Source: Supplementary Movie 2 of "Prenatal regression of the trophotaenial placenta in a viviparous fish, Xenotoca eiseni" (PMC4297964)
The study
Goodeid embryos develop in the mother's ovary and take up maternal nutrients through trophotaeniae, ribbon-like processes that extend from the perianal region and are not fused to maternal tissue. In the embryo they consist of an epidermal cell layer, mesenchyme, blood vessels and blood cells. They were already known to be reduced at birth and gone within days; the authors study how they are removed.

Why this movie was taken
It is a live observation of the perianal processes of a fry (newborn fish, about 15 mm long), regarded as residues of the trophotaeniae. It accompanies a figure on the vessels of these processes. Single greyscale panel; no genetic modification, drug or fluorescent marker is mentioned for it. 101 frames; the printed clock runs from 0 to 10 s, so about 0.1 s per frame. Scale bar 500 µm. The paper does not state the microscope used for this movie.

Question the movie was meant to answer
What, if anything, moves inside the processes of the fry, and where?

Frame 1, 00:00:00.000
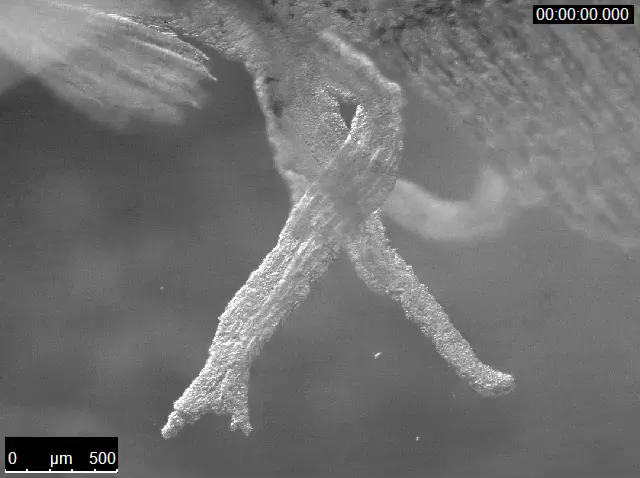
The trophotaeniae of this newborn fish have lost their job: before birth they served as its placenta, and now they hang from the perianal region as residues. In the ovary, the epidermal layer of each ribbon absorbed maternal nutrients, and vessels in the mesenchymal core connected that surface to the embryo's own circulation. In other goodeids, the epithelium is known to take up proteins by endocytosis. Birth ends the supply, so the movie asks whether anything, blood cells above all, still moves inside, and how far toward the tips.

The residues are still substantial. Two processes cross below their shared base, one broad and forked at its end, roughly 0.3 mm wide and over 1 mm long, the other slender and blunt; a curved, out-of-focus structure behind them is probably a third. Their granular surface suggests a continuous but rough epidermal covering, although shrinkage or early cell loss could also roughen it. Lengthwise streaks in the broad process may be vessels or simply folds in the tissue; unlabelled surface relief cannot separate these. The stubby, uneven ends fit partial regression, but the earlier shape is not shown. A single frame cannot reveal flow, so perfusion remains open: cells travelling along fixed paths would demonstrate it.

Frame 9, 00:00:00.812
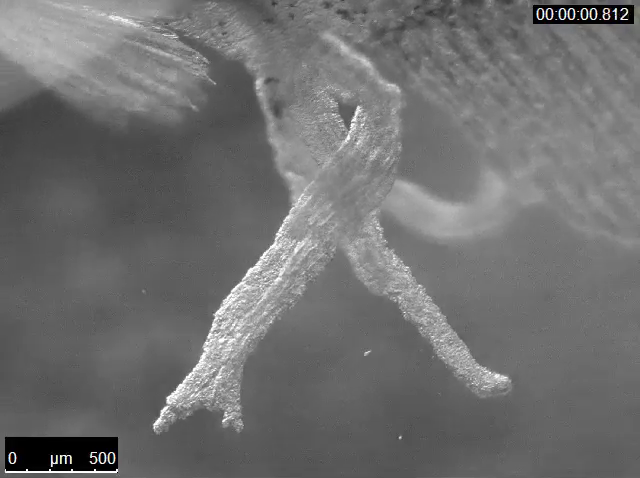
The fry's body carries its residues outward and back, and blood probably passes through the broad one. The perianal base moves about 30 µm away from the trunk, two thirds of it in the first 0.1 s, rests there, then returns in the last 0.2 s. The forked tip follows, then swings about 50 µm as the body returns, so water also bends this soft ribbon. The return coincides with a downward sweep of a blurred fin margin beside the smaller fin, and a nearby particle that had drifted outward turns back toward the trunk. No shortening suggests active contraction.

With the ribbon's own movement allowed for, its forked end still flickers: frame-to-frame brightness variance is about one and a half times higher along narrow lanes than in the tissue between. The lanes match vessels in the authors' enlarged recording of this same end, where blood cells stream toward the tip at roughly 0.12 mm/s in one vessel and partly return in a neighbour. Perfusion is therefore the likeliest cause here, although single cells cannot be followed beneath the rough epidermis, and I cannot confirm such lanes in the slender process.

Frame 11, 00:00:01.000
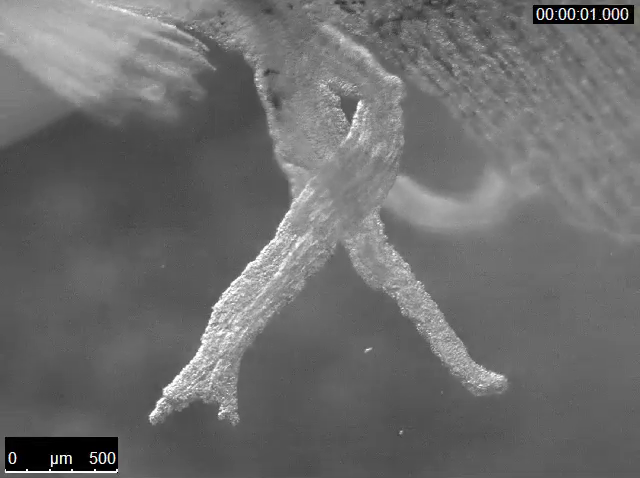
The fry's body rises toward the trunk side and carries its residues along. The perianal base moves about 35 µm, and the third structure and large finned surface about 30–35 µm, slightly more in the first 0.1 s than the second. The broad ribbon's forked tip travels about 45 µm in step with them, so its attachment carries most of this movement and water adds a little bending. The slender tip shifts only about 20 µm, mainly sideways.

The fry's fin muscles probably drive the movement: the smaller fin's rays lift about 55–60 µm, more than the body, while the blurred fin margin beside them sweeps about 170 µm the opposite way. A particle on that side drifts roughly 140 µm toward the fin, while particles between the processes move only about 20 µm, which supports local stirring.

The flicker continues along the same lanes at the forked end despite the movement, which supports blood flow there. Individual cells cannot be followed.

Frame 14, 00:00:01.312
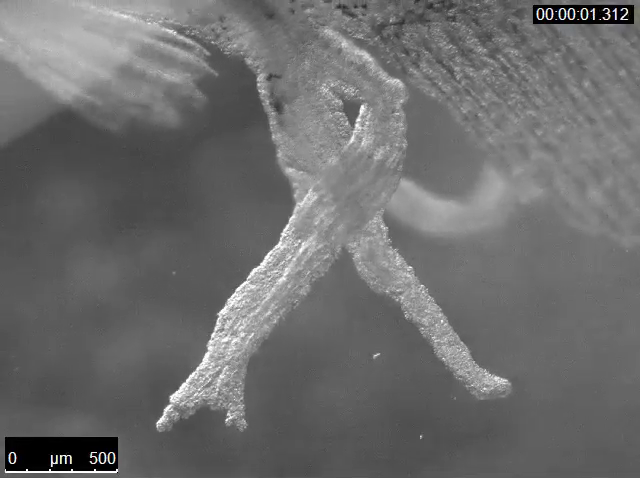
The fry's fin ends its downstroke, and the body reverses with it. The blurred fin margin is lowest near 1.1 s, then rises about 70 µm by 1.3 s. The perianal base creeps a few more micrometres toward the trunk until 1.1 s and then moves about 27 µm outward. This opposing movement suggests that the body recoils from the stroke, although trunk muscles could act at the same time.

The broad ribbon's forked tip moves nearly 50 µm outward and toward the slender process, mostly after the first 0.1 s, whereas the slender tip moves about 25 µm. Particles in the water drift about 45–90 µm in the same sideways direction, so the current now reaches between the processes and bends the broad ribbon further than its root carries it.

The forked outline keeps its shape without visible shortening. Along the vessel lanes at this end the tissue goes on flickering more than elsewhere, as passing blood cells would make it do, though none can be traced singly.

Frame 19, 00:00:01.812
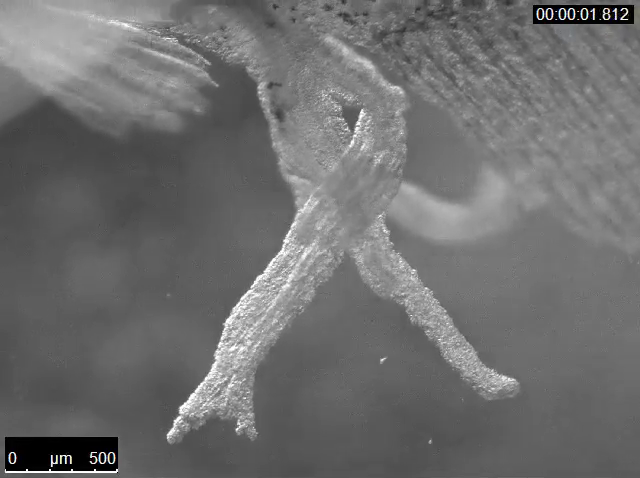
The fry's body keeps moving outward, carrying its residues, while water bends their free ends. The perianal base advances about 35 µm, and the third process and large finned surface shift with it. The blurred fin margin stays nearly level, then rises about 85 µm in the last 0.1 s as the fin starts a faster upstroke. The broad ribbon's forked tip moves about 65 µm, with most of its sideways swing in that same step, and the slender tip moves about 35 µm. Nearby particles jump sideways about 22 µm together, whereas the base moves only about 10 µm, which supports a passive response to a pulse of water sent out by the fin.

In young zebrafish the heart beats about 160 times per minute (PMC9719527), so several beats have probably passed. No rhythmic throb of the ribbon is obvious, but that does not argue against blood flow: the lanes at the forked end keep flickering while the granules and folds between them hold their places.

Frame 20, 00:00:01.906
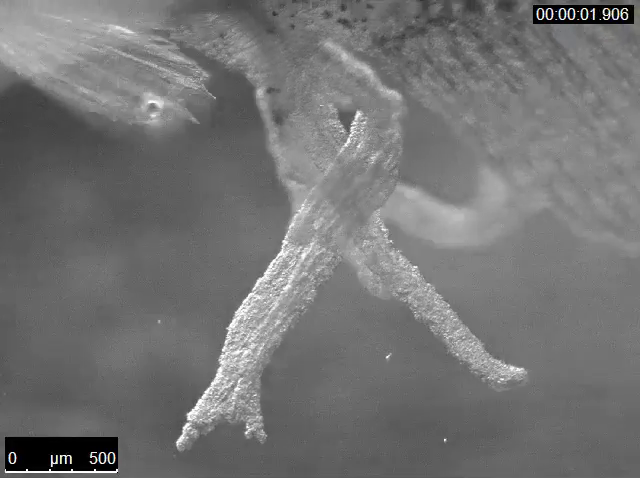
The fry's fin sweeps quickly upward and its body is pushed outward, while the residues' free ends are swept sideways. In this single 0.1 s step the blurred fin margin rises about 155 µm, and the perianal base moves about 20 µm away from the trunk and slightly toward the smaller fin, which fits recoil from the stroke. Both free ends swing the opposite way: the forked tip moves about 50 µm, and the slender tip about 60 µm, lifting toward the trunk. Particles near the slender process drift about 25–65 µm in the same sideways direction, while one beside the fin is driven about 120 µm outward, so the stroke's wake probably bends the soft ribbons.

The base and large finned surface lose sharpness while the smaller fin's rays sharpen. This suggests that the body also tilts slightly, although refocusing could contribute.

The broad ribbon keeps its width, which argues against active contraction. So fast a step adds little evidence about blood flow.

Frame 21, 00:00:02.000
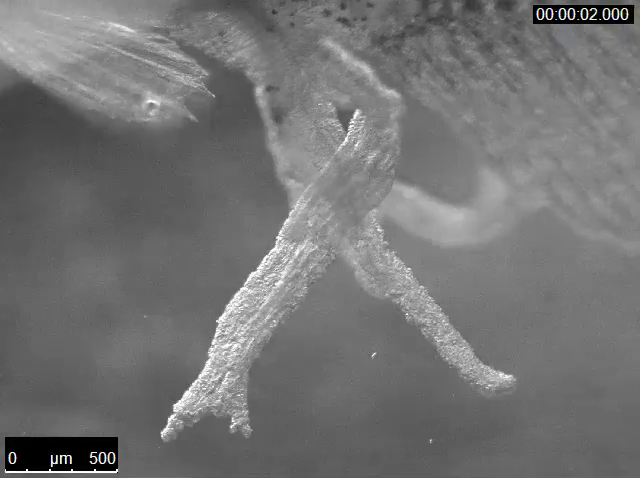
The fry's body has nearly stopped, and moving water now swings its residues by itself. The perianal base and its pigment spots shift by no more than a few micrometres and the smaller fin by less than 10 µm, while displacement grows down the broad ribbon to about 80 µm at its forked tip. The slender tip moves about 65 µm. Both processes turn the same way by roughly 3° about their roots, so the broad tip lifts toward the trunk while the slender one drops away from it. Three separate particles drift about 65–70 µm in the same sideways direction, which supports a broad current bending soft, passive tissue. The tilt I proposed in the last note is therefore not needed for this step.

The broad ribbon neither shortens nor narrows, and its granules and streaks turn with it. Although the base is steady, I can follow no cell along a vessel path there or further out; one 0.1 s step cannot exclude slow or deep flow.

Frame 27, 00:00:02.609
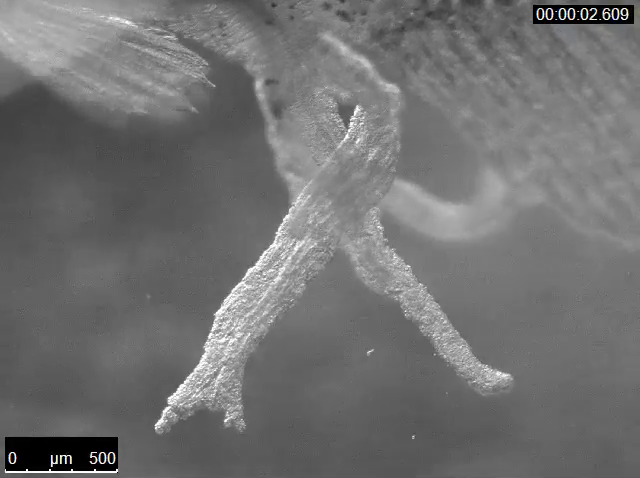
The fry holds its fin raised and falls quiet for about half a second, and its residues become almost still. A drifting particle travels about 40 µm in the first 0.1 s, then nearly stops, while the broad ribbon's tip stays within roughly 10 µm until 2.4 s. Swinging that fades with the current supports passive bending.

This stillness gives the first good test for movement inside. The steady granules hold their places, yet the vessel lanes at the forked end continue to flicker more than the tissue between them. Blood cells passing beneath the epidermis would do this, whereas water movement would not pick out those lanes. Single cells still cannot be followed, probably because each spans only a few picture elements and advances by more than its own width between frames.

In the last 0.2 s the fry's body begins to rise as the fin starts down. The perianal base moves about 20 µm toward the trunk and the forked tip is carried about 35 µm. The slender process's root also sharpens, probably because the body tilts slightly.

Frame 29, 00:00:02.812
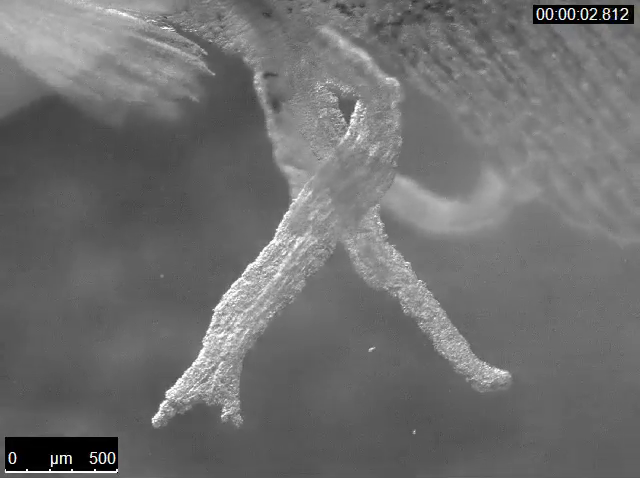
The fry's rise is part of a longer body movement, which carries the residues further toward the trunk. The perianal base, its pigment spots, the third process and the large finned surface all rise about 20–30 µm. The broad ribbon's forked tip moves about 30 µm, no farther than its root, so the ribbon is carried by its attachment, whereas the slender tip lags at about 15 µm.

The smaller fin's rays lift nearly 50 µm, more than the body, while the blurred margin beside them sweeps down about 95 µm, which suggests that the fin's own muscles act too. A particle on that side is swept about 105 µm toward the trunk, while two near the slender process move only 10–25 µm, again pointing to local stirring by the fin.

The base sharpens and the gap between the processes opens slightly, probably as the animal tilts into focus. The flicker remains concentrated along the forked end's vessel lanes, as blood flow would predict, even though the ribbon is moving.

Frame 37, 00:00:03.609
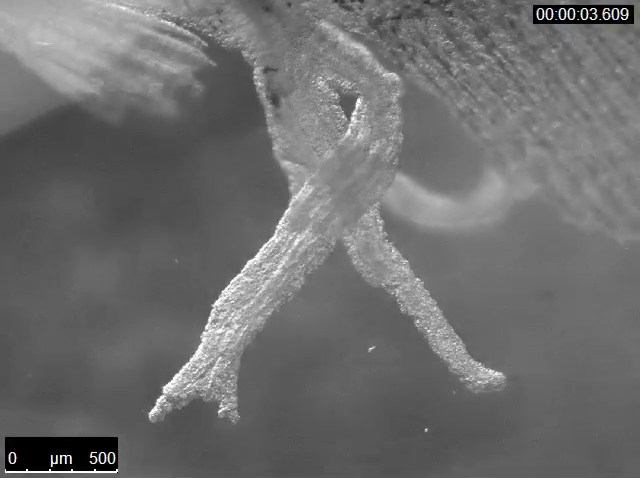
The fry's body movement dies away within about 0.3 s, and its residues settle again. The perianal base rises about 20–25 µm, and the forked tip and slender tip each shift about 25 µm, mostly before 3.2 s. The fin slows with them: its blurred margin sinks about 50 µm early on and barely moves afterward. Two particles drift about 55 and 100 µm, also mainly early, so body and water calm together and the ribbons simply follow.

The base and the large fin's rays sharpen, probably because the animal now lies slightly closer to focus. In this calm, sharp view the flicker outlines the lanes of the broad ribbon's forked end especially well and overlies the vessel pattern of the close-up, while surrounding granules stay put. Blood therefore probably still reaches the far end of this regressing process. Individual cells remain untraceable, as they should be: at 0.1–0.2 mm/s each would advance 10–20 µm between frames, more than a typical fish red cell's own length or close to it.

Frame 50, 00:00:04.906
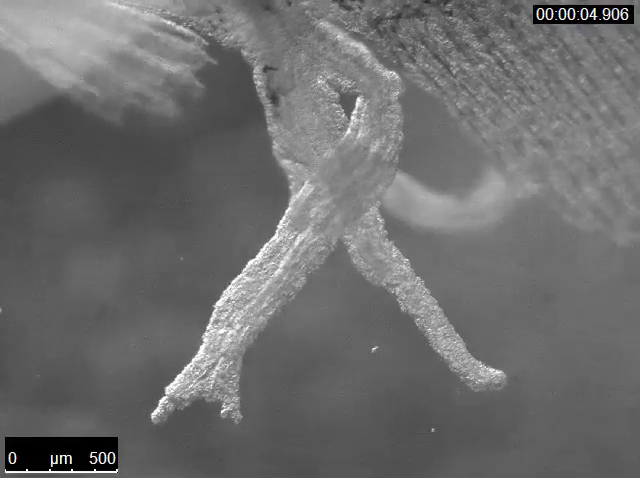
The fry sculls gently with a fin, and its body bobs against each stroke, so the residues ride up and down a little. The blurred margin beside the smaller fin dips, rises by about 140 µm, dips again and begins another rise, with a cycle of about 0.8 s. The perianal base moves the opposite way each time: about 10 µm toward the trunk as the margin sinks, then about 20 µm outward as it rises, and back. The forked tip swings about 30 µm with the same rhythm and ends near where it began. The nearest particle also opposes the fin, over about 55–60 µm, which supports local stirring. Recoil from the fin explains the bobbing, and the rhythm seems too slow for the heartbeat expected in a young fish.

Through this long, gentle stretch the granules keep their arrangement, while the vessel lanes at the forked end flicker with about one and a half times the variance of the tissue between. Steady bobbing would not select those lanes, so blood flow is the better explanation.

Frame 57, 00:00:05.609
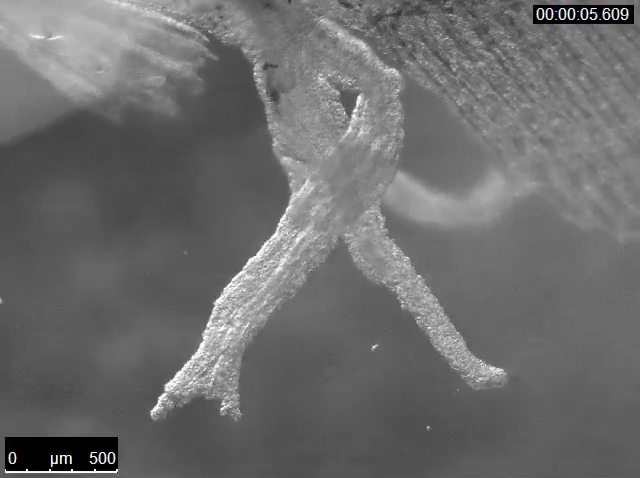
The fry goes on sculling gently, and its residues bob with the body. The blurred fin margin rises about 40 µm, then sweeps down by roughly 180 µm between about 5.1 and 5.5 s before turning back, and the nearest particle again goes the other way, rising about 65–70 µm. Bright patches appear on the smaller fin during the downstroke; they probably mark rays catching light as the fin tilts and are not travelling blood cells.

The perianal base first moves about 15 µm outward and then lifts about 26 µm, ending roughly 10 µm nearer the trunk. The forked tip follows the same course over about 30 µm, and the third process and large fin over about 20–25 µm. Such similar excursions, opposite to the fin's, fit carriage by a body recoiling from the strokes.

Within the broad ribbon the surface granules keep their arrangement, while the vessel lanes at the forked end still flicker. That continued activity supports blood flow near the ribbon's end, although no single cell can be followed.

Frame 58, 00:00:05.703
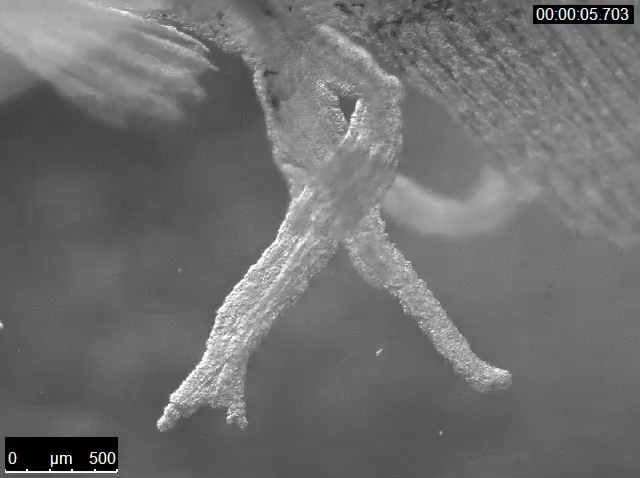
The fry ends its calm with a quick body movement that thrusts the residues outward, away from the trunk. In this one 0.1 s step the perianal pigment spots move about 30 µm, much more than in the preceding calm, and the third process and large fin's edge follow by a similar distance. The blurred fin margin rises by roughly 150–200 µm, so the body movement may be recoil from a stronger fin stroke, although trunk muscles could also act.

The broad ribbon's forked end travels about 50–70 µm, outward and toward the slender process, whereas the slender tip shifts only about 25 µm. Nearby particles beside the broad ribbon are swept outward some 85–115 µm, so water probably adds passive bending to the carriage from the base. The base and large fin soften, suggesting a slight tilt out of focus.

Streaks and granules move with the ribbon, and I can follow no blood cell; this movement adds little evidence about perfusion.

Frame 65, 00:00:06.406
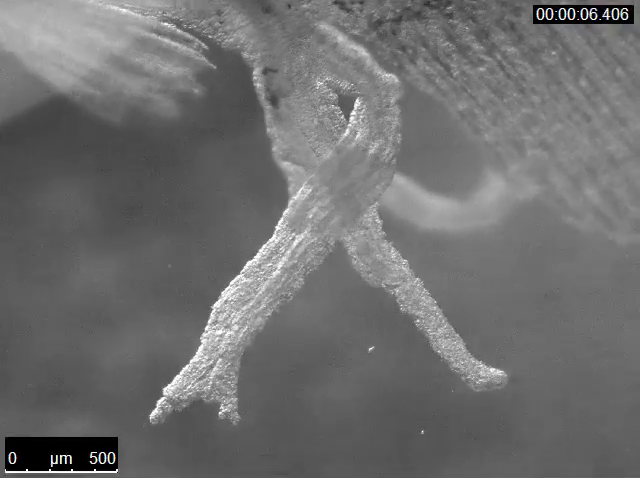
The fry's outward thrust continues for another 0.2 s, holds, and then reverses, and the residues return with the body. The perianal base moves about 18 µm farther outward, rests until about 6.0 s and then comes back nearly 30 µm toward the trunk. The broad ribbon's forked tip follows a similar course, ending about 45 µm from where it started, sideways and toward the trunk, mostly after 6.0 s. The body therefore explains much of this return, and water probably adds the sideways bend. The slender tip shifts only about 20 µm.

The fin drives the sequence: its blurred margin finishes rising, by about 30 µm, then lowers about 120 µm as the base comes back. The particle nearest it is first carried outward and then returns about 75 µm toward the trunk, again opposite to the fin.

As the movement slows, the base sharpens slightly. The vessel lanes at the forked end keep flickering while granules travel with the tissue, consistent with continuing blood flow.

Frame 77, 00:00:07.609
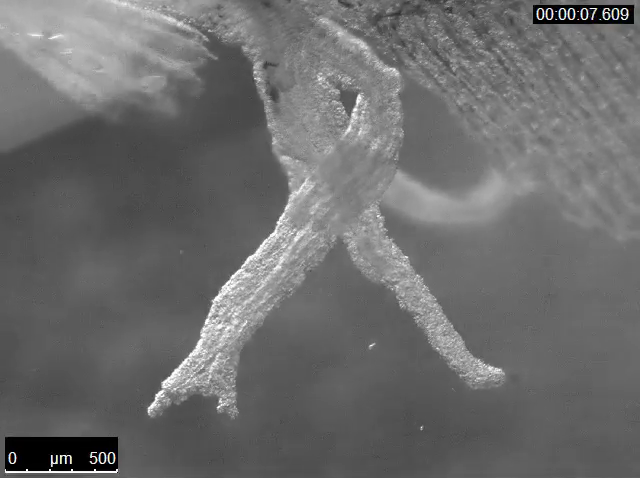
The fry sculls regularly, and its body bobs in apparent recoil, carrying the residues with it. The blurred fin margin is low near 6.7 s, high near 7.1 s, then sweeps down roughly 220 µm by 7.6 s, a cycle of about 0.9 s. The perianal base goes the other way, about 27 µm outward during the upstroke and about 33 µm toward the trunk during the downstroke. The forked tip dips about 40 µm and then lifts about 50 µm, so it follows the body and bends somewhat further. Over the whole interval the base and third process rise about 20–25 µm and the forked tip about 30 µm. The earlier pairing of a rising fin with an outward thrust at 5.7 s fits the same recoil.

A particle beside the broad ribbon rises, falls and rises again, opposite to the fin, confirming local stirring. Bright patches return on the smaller fin at both low positions, which supports light catching tilted rays.

The vessel lanes at the forked end stand out again by their flicker, although the surface granules hold their arrangement; blood flow remains the likeliest explanation.

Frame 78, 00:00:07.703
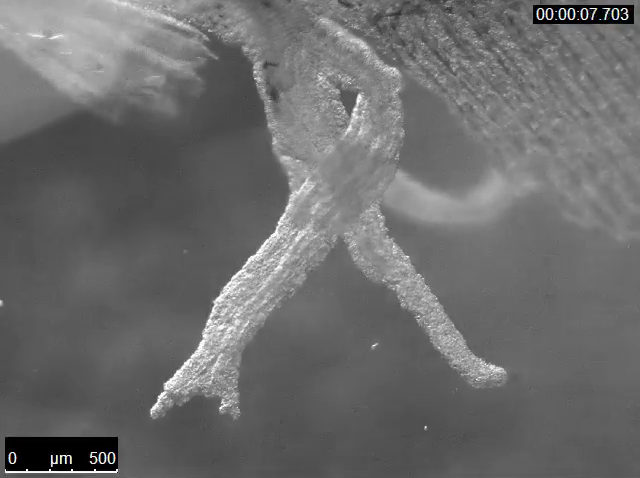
The fry's fin reverses from downstroke to upstroke: its blurred margin rises about 40 µm in this single 0.1 s step, which continues the roughly 1 s sculling cycle. The perianal base, its pigment spots and the third process stay within a few micrometres, so the body shows no measurable outward recoil yet. The stroke may still be too weak at its turning point to push the trunk, so this step neither supports nor rules out the recoil I proposed.

The residues sway slightly in the moving water. The forked tip shifts about 10–15 µm sideways and the slender tip about 10 µm, while particles beside and between the processes drift about 15–25 µm the same way. Movement that fades toward a still root again indicates passive bending.

The roots are sharp and steady, and I can follow no blood cell there. One step adds little to the evidence for flow that the flickering lanes of the forked end have given.

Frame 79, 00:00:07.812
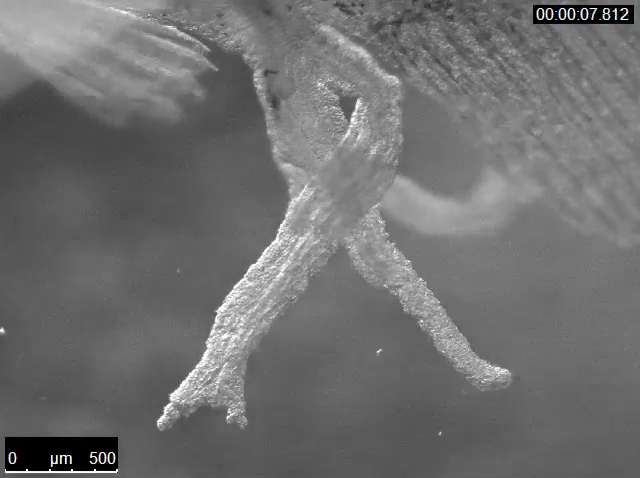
The fry's fin now speeds through its upstroke, and the body is thrust outward, away from the trunk, just as it was at 5.7 s. The blurred fin margin rises roughly 200 µm in this one step, against about 40 µm in the last, while the perianal pigment spots and the third process move outward about 30–35 µm. Thrust that comes with the fast part of the stroke supports recoil, although trunk muscles firing with the fin could produce the same pairing.

The broad ribbon's forked end travels about 60 µm, outward and toward the slender process, whereas the slender tip shifts only about 25 µm, mostly sideways. A particle beside the broad ribbon is swept outward about 90 µm, so the fin's wake probably bends this ribbon further than its root carries it.

The bright patches on the smaller fin vanish during the upstroke, again fitting tilted rays. The granules move with the ribbon. A single fast step adds little about blood flow, and no cell can be followed in it.

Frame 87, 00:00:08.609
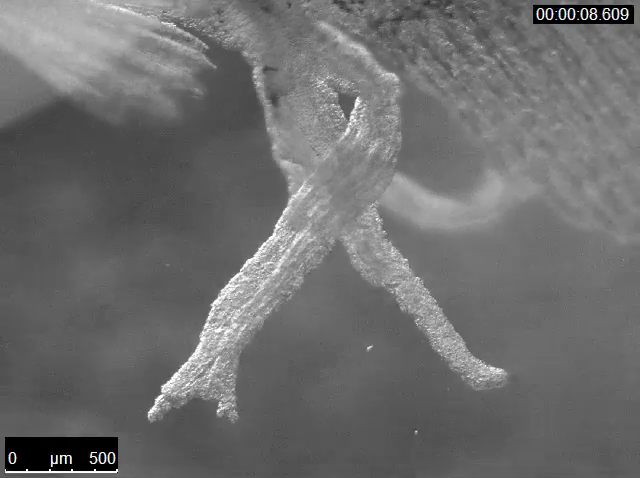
The fry's fin finishes its upstroke, is held raised, and sweeps down again, so the outward thrust runs out and the residues swing back toward the trunk. The perianal base moves about 24 µm farther outward in the first 0.2 s, whereas the forked tip overshoots by about 15 µm in the first 0.1 s and then holds nearly still. From about 8.3 s, as the blurred fin margin lowers by roughly 150 µm, the base returns about 30 µm and the tip about 55 µm. The body therefore explains more than half of the return, consistent with the proposed recoil, and water probably bends the soft ribbon the rest of the way.

The nearest particle supports this: it moves outward about 75 µm by 8.1 s, pauses, then returns about 95 µm toward the trunk as the fin descends. The slender tip, farther from this fin, shifts only about 20 µm.

The ribbon does not shorten. The vessel lanes at its forked end keep flickering above the surrounding tissue, which supports continuing blood flow.

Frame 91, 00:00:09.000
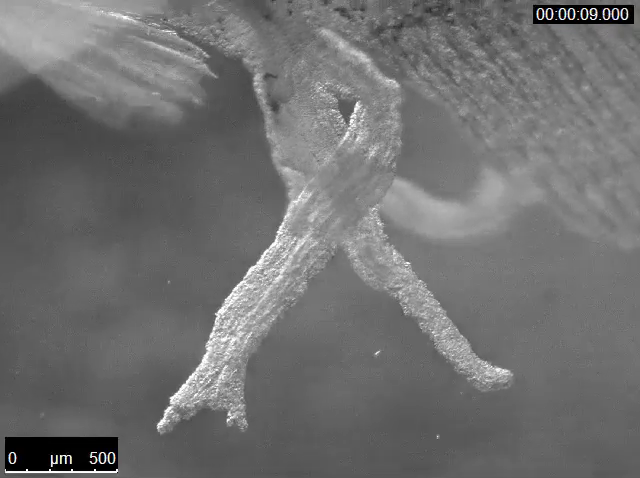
The fry completes its downstroke and starts another fast upstroke, so its body is thrust outward again, about 1.2 s after the last thrust. The blurred fin margin is lowest at about 8.8 s, then rises roughly 250 µm by 9.0 s. The perianal base, which had moved about 17 µm toward the trunk during the downstroke, moves outward nearly 50 µm over those last 0.2 s, and the third process and large fin follow. Repeated pairing with the upstroke strengthens the recoil interpretation, although rhythmic trunk muscle activity could still contribute.

The nearest particle rises about 55 µm toward the trunk until 8.8 s, then is swept outward some 135 µm. The broad ribbon's forked end first lifts about 20 µm, then travels about 75–80 µm, roughly 1.6 times as far as its root, whereas the slender tip shifts only about 25 µm. Water therefore probably adds bending mainly to the ribbon nearer this fin.

Despite this movement, the flicker still follows the forked end's vessel lanes, as blood flow would predict.

